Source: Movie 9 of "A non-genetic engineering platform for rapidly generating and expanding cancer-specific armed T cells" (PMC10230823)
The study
The authors culture human blood mononuclear cells with IL-2 and a bispecific antibody (BsAb). One end binds CD3 on T cells, the other binds prostate-specific membrane antigen (PSMA). They compare four antibody structures and test how the resulting T cells behave with prostate cancer cells.

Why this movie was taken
It is one of a set filming T cells, unarmed or armed with each BsAb structure, with LNCaP (PSMA-positive) or PC-3 human prostate cancer cells. Here T cells armed with the scFv-scFv form are co-cultured with PC-3, generally regarded as PSMA-negative (not stated in the text). Single panel, greyscale transmitted light, no fluorescent marker; no label says which cells are which. Methods: cancer cells plated 24 h earlier, T cells added at 2:1, images every 5 min for 10 h. The file has about 181 distinct frames, more than that schedule gives, so exact timing is unsure. No clock or scale bar is visible.

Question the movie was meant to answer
How do these armed T cells move and interact with PC-3 cells, and what happens to the PC-3 cells over time?

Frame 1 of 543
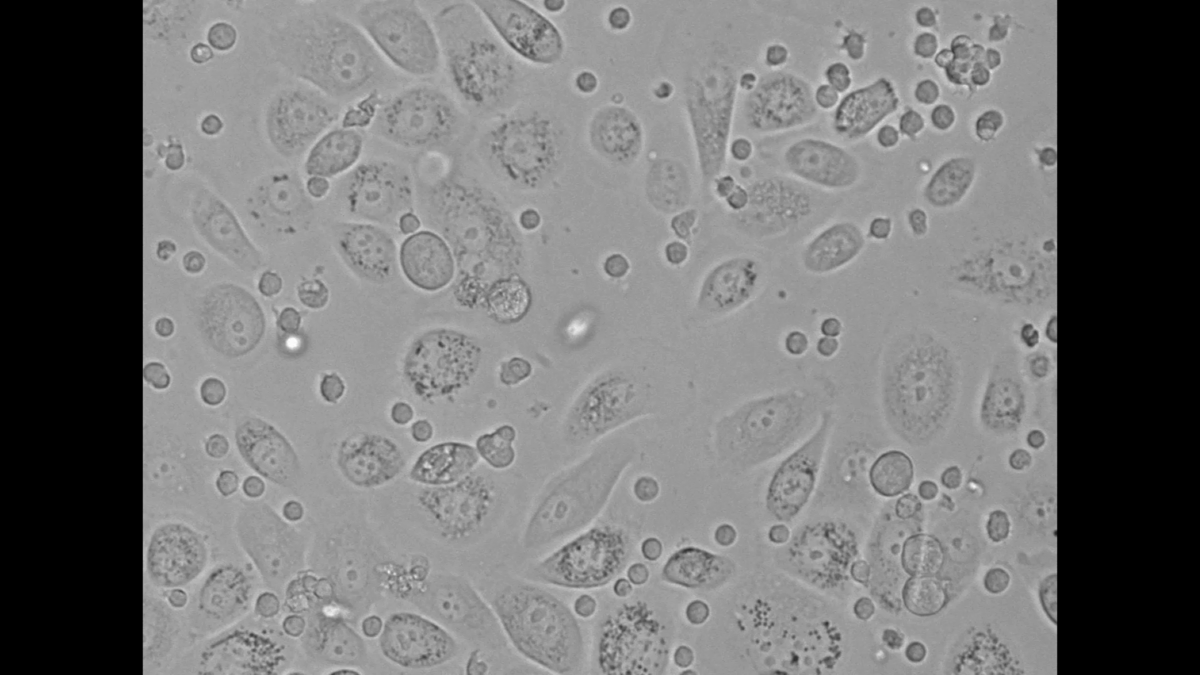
Two cell populations share this dish, and the experiment asks whether one will kill the other. The large, flat, spread cells with visible nucleoli are almost certainly PC-3 carcinoma cells, many with dark granules around the nucleus, probably lysosomes, other vesicles or lipid droplets. The small, compact cells scattered among them fit T cells, although nothing is labelled.

An armed T cell carries BsAb bound to CD3, leaving the PSMA arm free. On a PSMA-positive target, that arm would bridge the two membranes, cluster CD3 and trigger a synapse that releases perforin and granzymes. PC-3 is generally regarded as PSMA-negative, so this co-culture mainly tests whether armed T cells stay harmless without antigen, or act through residual activation from their culture.

At the start, the tumour layer is sparse and mostly healthy, its cells still well spread. A few are smooth and round, including a touching pair that probably just divided; one coarsely granular round cell may already be dying, with no cause assignable. Most T cells are round and single, some are irregular or elongated as if beginning to crawl, and a small group is clumped together. Several touch PC-3 cells, but a single frame cannot separate chance settling from stable engagement.

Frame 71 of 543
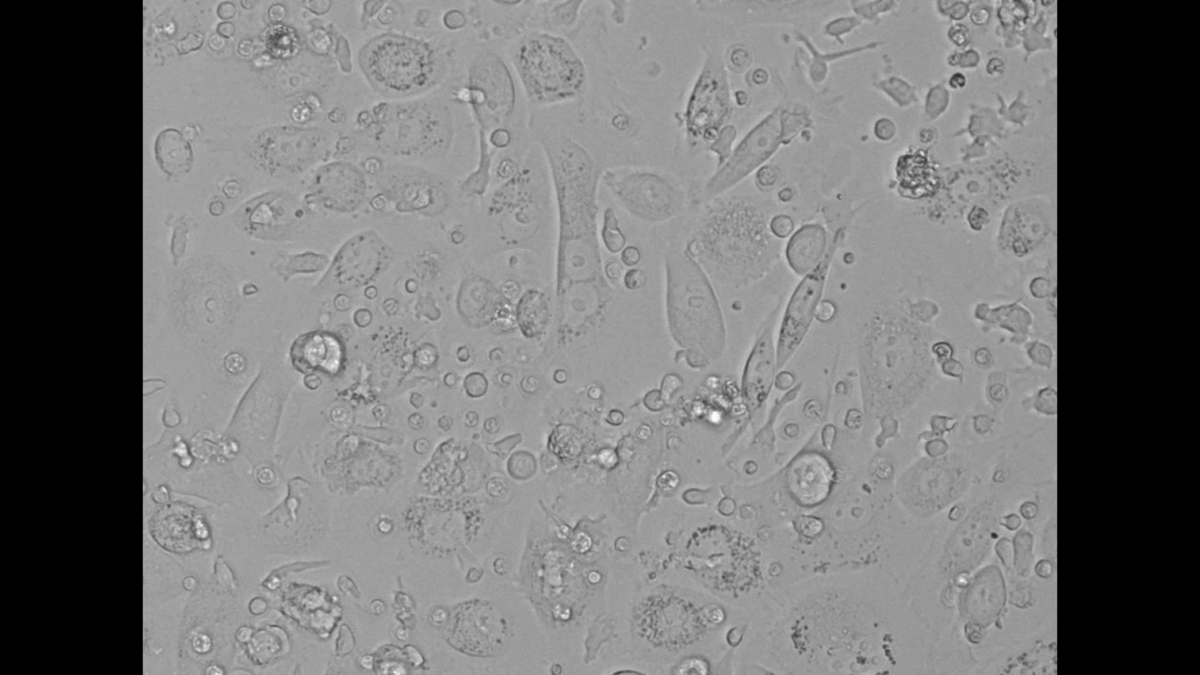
The T cells settle onto the tumour layer and then begin to search it. Round T cells first become more numerous, as suspended cells land, then fewer as some take on the broad fronts and trailing tails of actin-driven crawling; many are still round at the end. They also gather into a large cluster around PC-3 cells near the original clump, which then loosens. IL-2 and CD3 stimulation during culture could account for this motility without antigen.

Meanwhile a PC-3 cell divides. A large smooth sphere beside a broad, spread neighbour furrows into a dumbbell, is two touching daughters one image later, and both flatten about five images after that, with T cells close by. A second smooth sphere is splitting as the interval ends.

At least one PC-3 cell near the T cell cluster appears to die. It rounds up with small cells pressed against it, its surface turns coarse, and it ends as a dark, shrunken, heavily blebbed body, which fits apoptosis. T cell contact comes before the blebbing, so granule killing is possible, but spontaneous death is not excluded. Its granular neighbour stays spread despite nearby T cells. Other PC-3 cells look ragged only in the defocused last image; just before it they are intact, so damage is patchy.

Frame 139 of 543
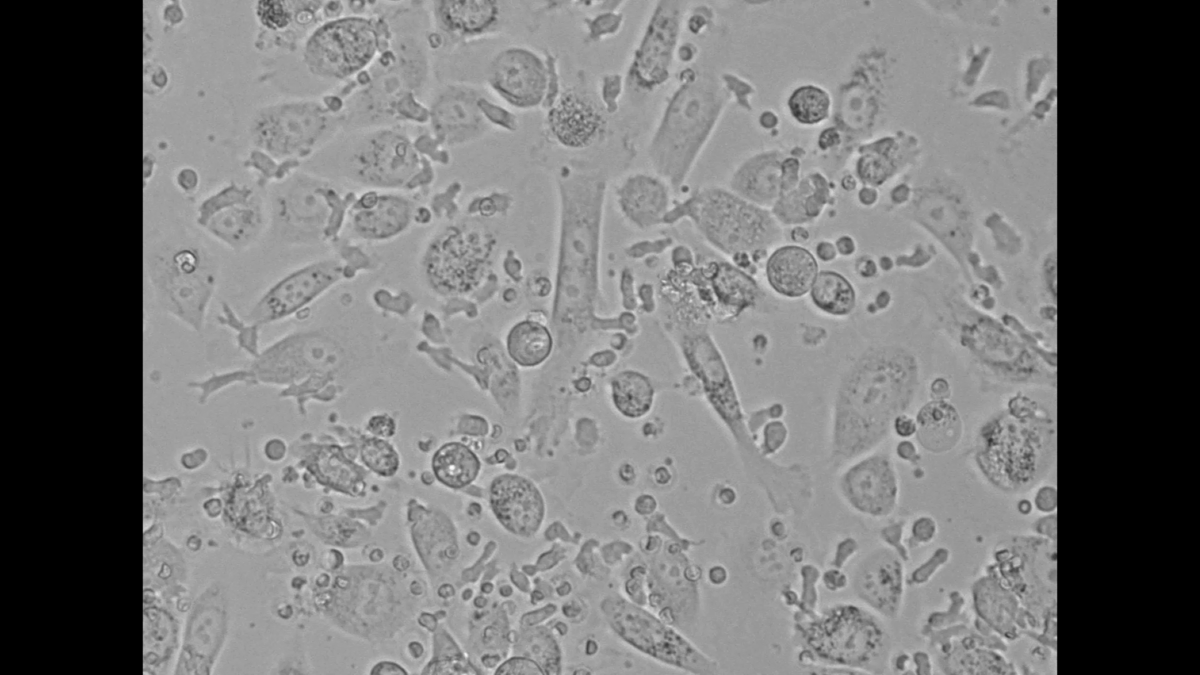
The armed T cells are now crawling through the tumour layer and along PC-3 edges, and most contacts look like probing rather than killing. Round T cells fall to about half as more become elongated, with a broad front and narrow rear. T cells press against and seem to cross the margin of a large granular PC-3 cell, yet it stays spread. Without PSMA to cluster CD3, such contacts would probably lack a stop signal, but coarse time sampling cannot measure how long they last.

The PC-3 sphere that was splitting earlier resolves into two touching, smaller spheres, and within several images both flatten into slender spread cells, as daughters do when they re-form adhesions.

What appears to be the earlier apoptotic body loses its blebs and becomes a smooth, dark granular ball, fitting late apoptosis with failing membrane integrity. Several other PC-3 cells have rounded, meaning weakened adhesion, mitosis or early death. Two that touch near the centre were apart shortly before, so they are not new daughters. Many PC-3 cells keep intact outlines and nucleoli.

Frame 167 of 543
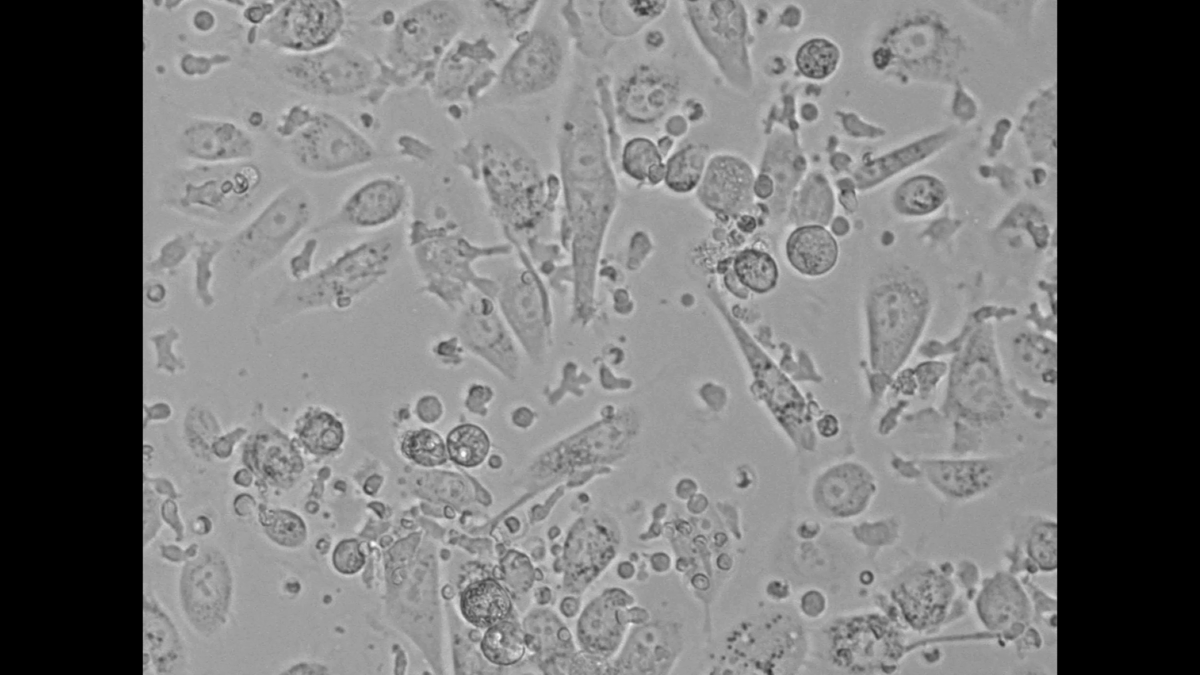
The PC-3 cells are mostly remodelling and moving rather than collapsing, and some of the rounding noted earlier now looks reversible. Of the two touching cells near the centre, the smaller pulls away and becomes oval, while its larger partner stays smooth and round. Another rounded cell appears to travel a long way and flatten briefly before rounding again beside other tumour cells, so it is probably alive and only loosely attached. The long central cell narrows into a spindle without blebbing.

One PC-3 cell does look worse. It borders persistent granular debris, pushes out a transient bulge, then contracts into a dark ball with small cells nearby. That could be early death, but rounding before mitosis or detachment is not excluded. Near the lower clump, other PC-3 cells are also dark, round and granular.

The T cells keep crawling and regrouping, yet most spread PC-3 cells they touch stay intact. Killing therefore still looks limited, and bystander or spontaneous death cannot be separated without controls.

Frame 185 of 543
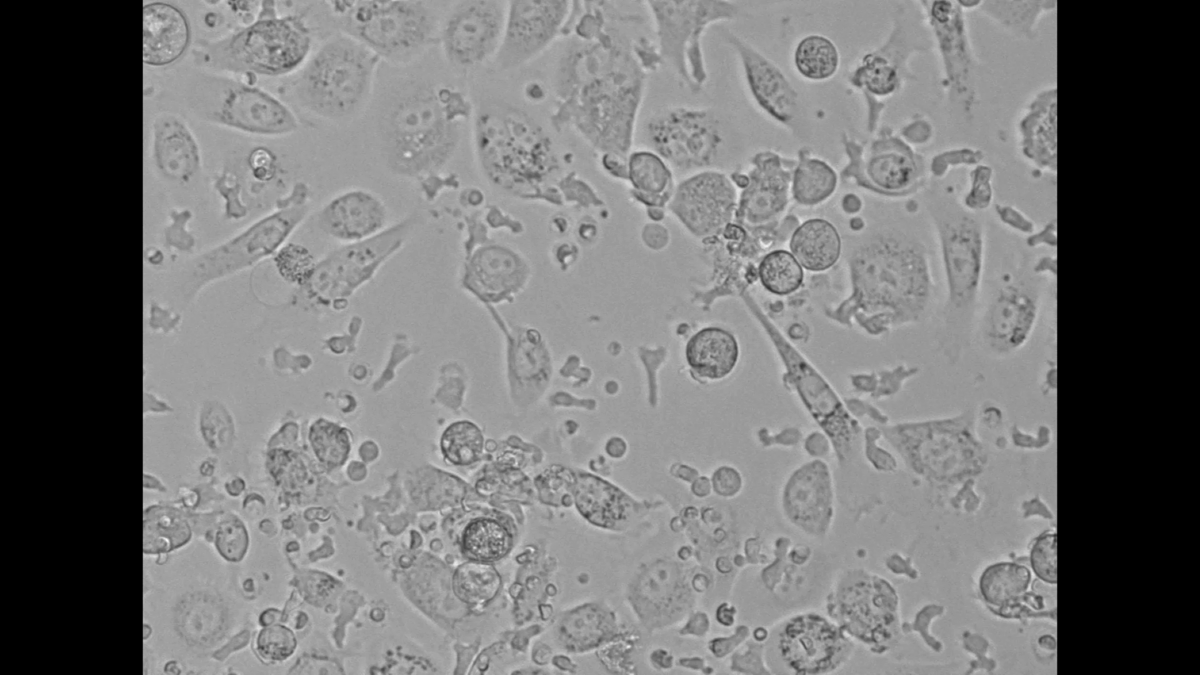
The PC-3 cells keep cycling between round and spread states, so rounding alone is a poor sign of killing here. The small partner that left the central pair rounds again, then re-attaches and spreads angular lamellae, even with T cells alongside. The rounded cell that had travelled to the upper tumour group leaves it, tapers into a spindle and crawls away. Conversely, a long granular spindle cell shortens and becomes a smooth sphere within about two images, without blebbing. Mitotic rounding or loss of adhesion is more likely than apoptosis; detaching interphase cells can round in much the same way as mitotic ones (PMC10165398).

The dark ball beside the debris stays smooth and intact, which weakens the earlier suggestion of early death. The large teardrop-shaped neighbour flattens broadly while T cells probe its edge.

A small granular body with a thin, clear membrane balloon comes to rest between two spread PC-3 cells. Its swelling fits membrane failure, but neither cell gives rise to it, so it is probably a loose corpse that drifted in, from a T cell or a shrunken PC-3 cell. Both neighbours stay spread, so T cell contact still brings no widespread killing.

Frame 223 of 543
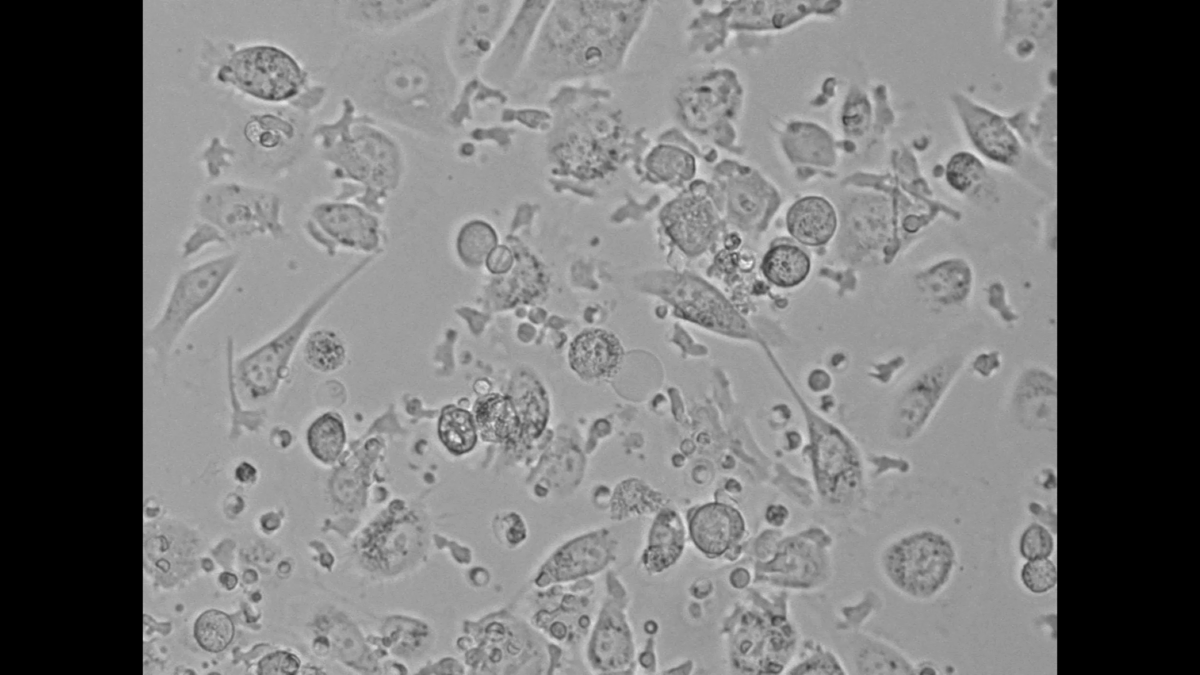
The PC-3 cells keep regaining adhesion even after fully rounding. The ruffled round cell near the centre spreads a scalloped lamella, meets the long spindle cell's process and elongates into a spindle, all without dividing. Its rounding therefore fits reversible loss of adhesion rather than apoptosis or mitosis. A flat neighbour does the opposite: it rounds early and stays round, with clear bulges coming and going. Blebbing, T cell contact or mitosis could explain this.

In the lower clump, a granular sphere sits inside the outline of a larger cell, then lies at its edge. Uptake of a dying cell is possible, but overlap looks the same in transmitted light.

The ballooned corpse slides off its two spread neighbours in the next image and is then gone, leaving both intact. Another granular body with a membrane balloon appears elsewhere without a visible precursor and shifts between images, so both are probably dead cells adrift.

T cells keep probing and clustering, but most spread PC-3 cells survive contact, fitting weak antigen-driven engagement.

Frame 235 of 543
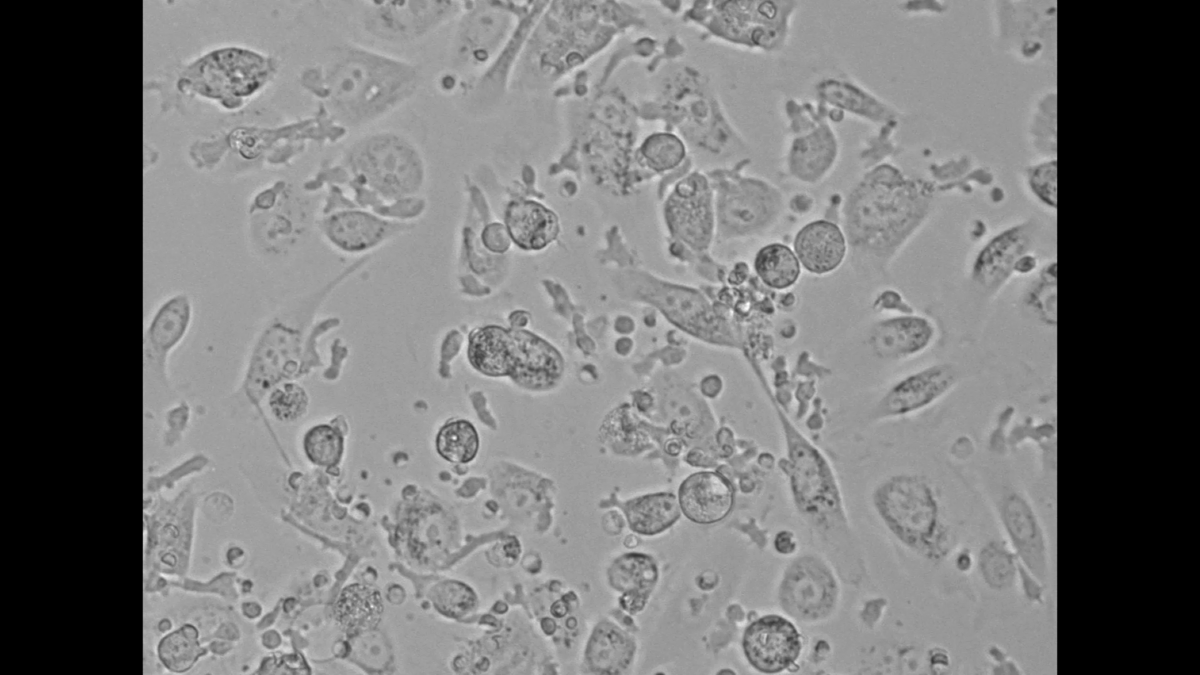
The PC-3 cells keep trading adhesion for rounding in both directions, with little sign that T cells drive it. One granular cell stretches into a long spindle, then apparently collapses within one image into a sphere trailing fine retraction fibres, fitting rapid detachment or mitotic entry. Conversely, a touching round pair at the edge re-attaches: one becomes a spindle while its partner flattens.

In the lower clump, the granular sphere and its larger neighbour shift together and stay joined, becoming a figure-eight as the larger cell contracts. Chance overlap is now less likely; adhesion fits best, and engulfment remains unproven.

The balloon-bearing body keeps its balloon for another image, then a matching granular body without one moves away, supporting a drifting dead cell whose membrane has failed.

Small crescent-shaped cells, probably T cells, change position around a smooth PC-3 sphere without provoking blebbing. Such roaming contact again suggests probing without effective antigen-driven killing.

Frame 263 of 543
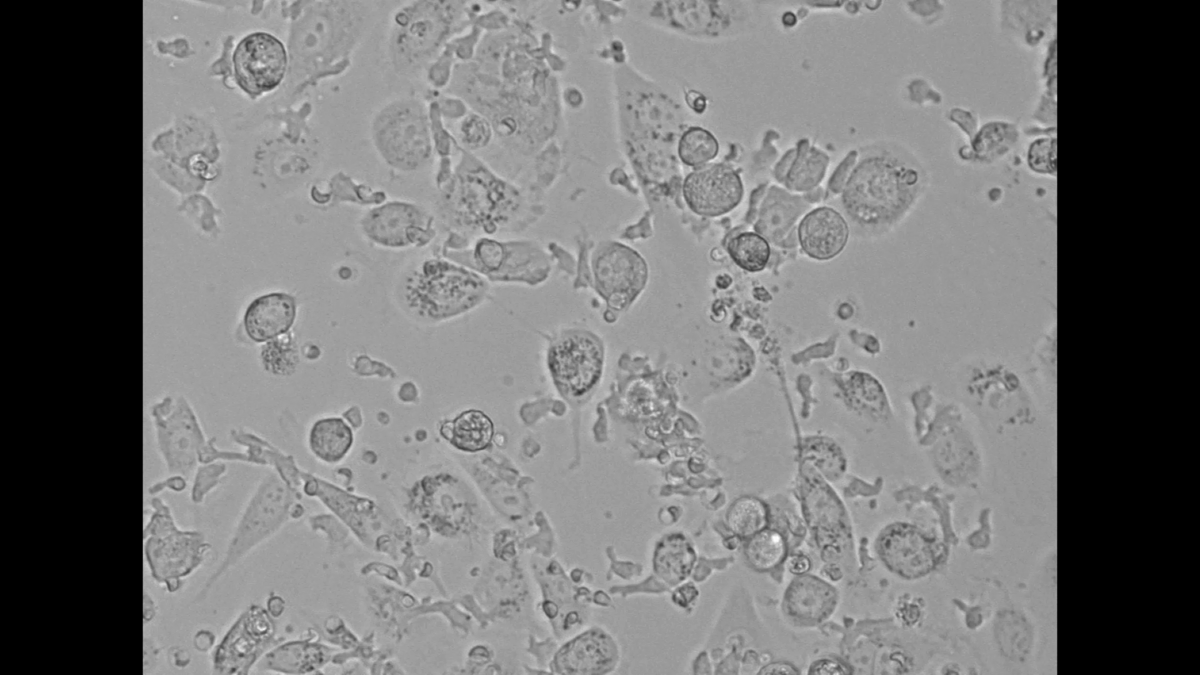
The PC-3 cells mostly recover from rounding, so loss of adhesion here still does not amount to killing. The figure-eight pair separates within a few images, both partners flattening into granular cells that move apart. This argues against engulfment, correcting that possibility. One later tapers to a trailing tail, as a crawling cell would. The sphere with retraction fibres also re-spreads without visible division, so reversible detachment now fits better than mitotic entry.

Other cells lose adhesion: the central spindle separates from its neighbour's long process and shortens to an oval, without blebbing. A large smooth sphere beside an oval partner is abruptly replaced by two touching spheres, both clearly smaller than it was. Division of the large sphere, with the partner flattened beneath, fits better than rounding of the partner alone, but overlap hides any furrow.

Possible damage centres on a pale, flat cell. The drifting granular body settles against it, and many small round bodies then gather there, hiding its outline. They could be T cells drawn to dead material or fragments of the cell itself. T cells elsewhere keep crawling past intact PC-3 cells.

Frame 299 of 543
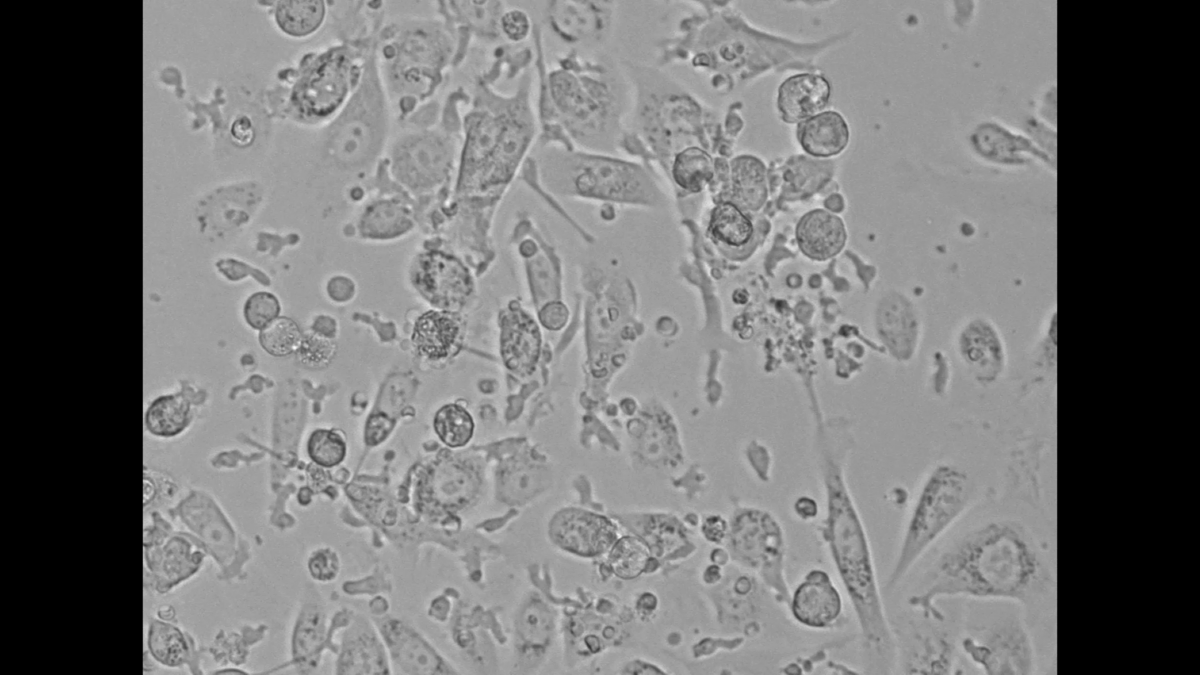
The PC-3 culture now divides and dies within the same interval. One large granular cell rounds into a smooth sphere, holds that shape for several images, then furrows and becomes two similar touching spheres. A second smooth sphere, stuck to a drifting dead granular body, abruptly becomes two lobes and then two smaller spheres that stay attached to the corpse. Mitosis thus explains some of the rounding here, and armed T cells nearby do not prevent it.

In contrast, the granular cell with a trailing tail loses its tail, rounds and becomes a dark ball covered in blebs. Unlike reversible rounding, the blebbing persists for several images before partly subsiding, which fits apoptosis. Small cells lie close before it collapses, so a T cell hit is possible, but spontaneous death remains an alternative.

The gathered bodies move off the pale cell, revealing a spread cell with a visible nucleus that later elongates. They were therefore probably T cells and dead material rather than its fragments, correcting the earlier damage concern. Another rounded neighbour re-spreads despite T cell contact, so killing still looks selective or incidental.

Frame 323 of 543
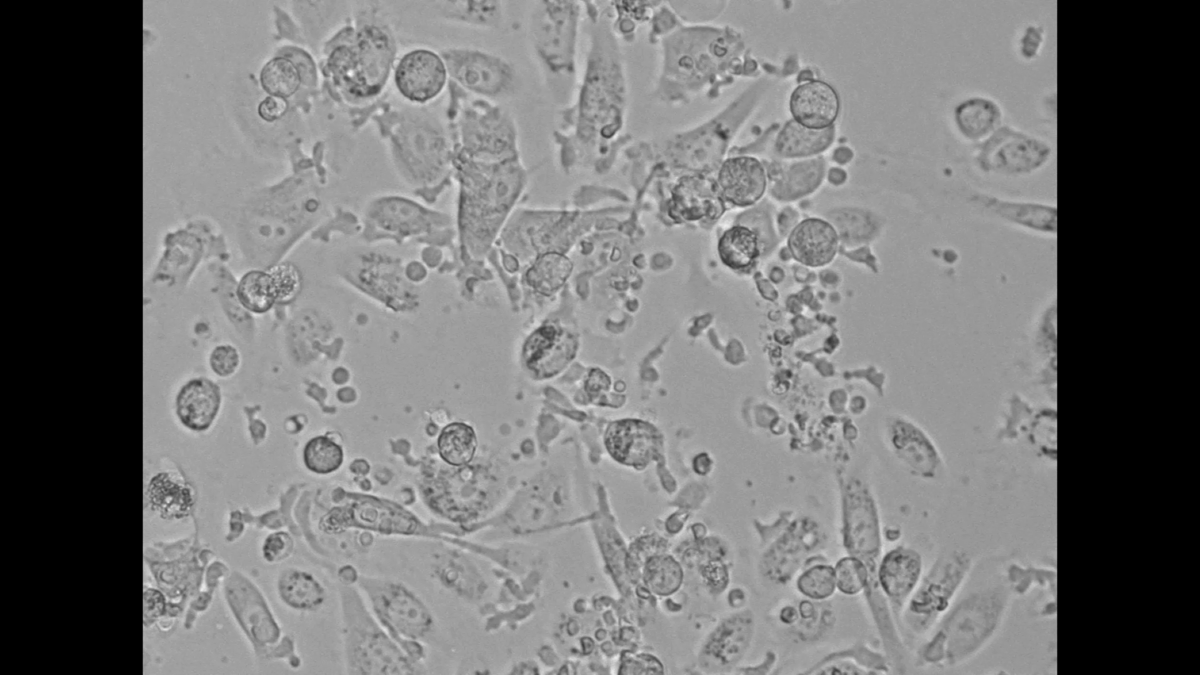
The tumour cells again show both outcomes, a probable division and a death running to its late stage. A smooth round PC-3 cell beside the long spindle stretches into an oval, then resolves into two similar, smaller touching spheres, as expected when mitosis splits its volume.

The blebbed apoptotic ball becomes coarsely granular. A thin, clear membrane balloon swells between it and its granular neighbour, fitting secondary necrosis as the dead cell's membrane fails, though overlap hides which cell owns it. Ball and balloon then leave; a similar body near the culture's edge is probably the same corpse adrift. The neighbour contracts but stays intact, so damage does not visibly spread.

Living cells keep remodelling: a spindle briefly rounds and re-attaches, while a granular neighbour crawls away, then shortens with a trailing tail. One cell in the upper clump turns lumpy, either from early blebbing or overlying T cells.

T cells keep roaming between largely intact targets, consistent with little PSMA-driven engagement.

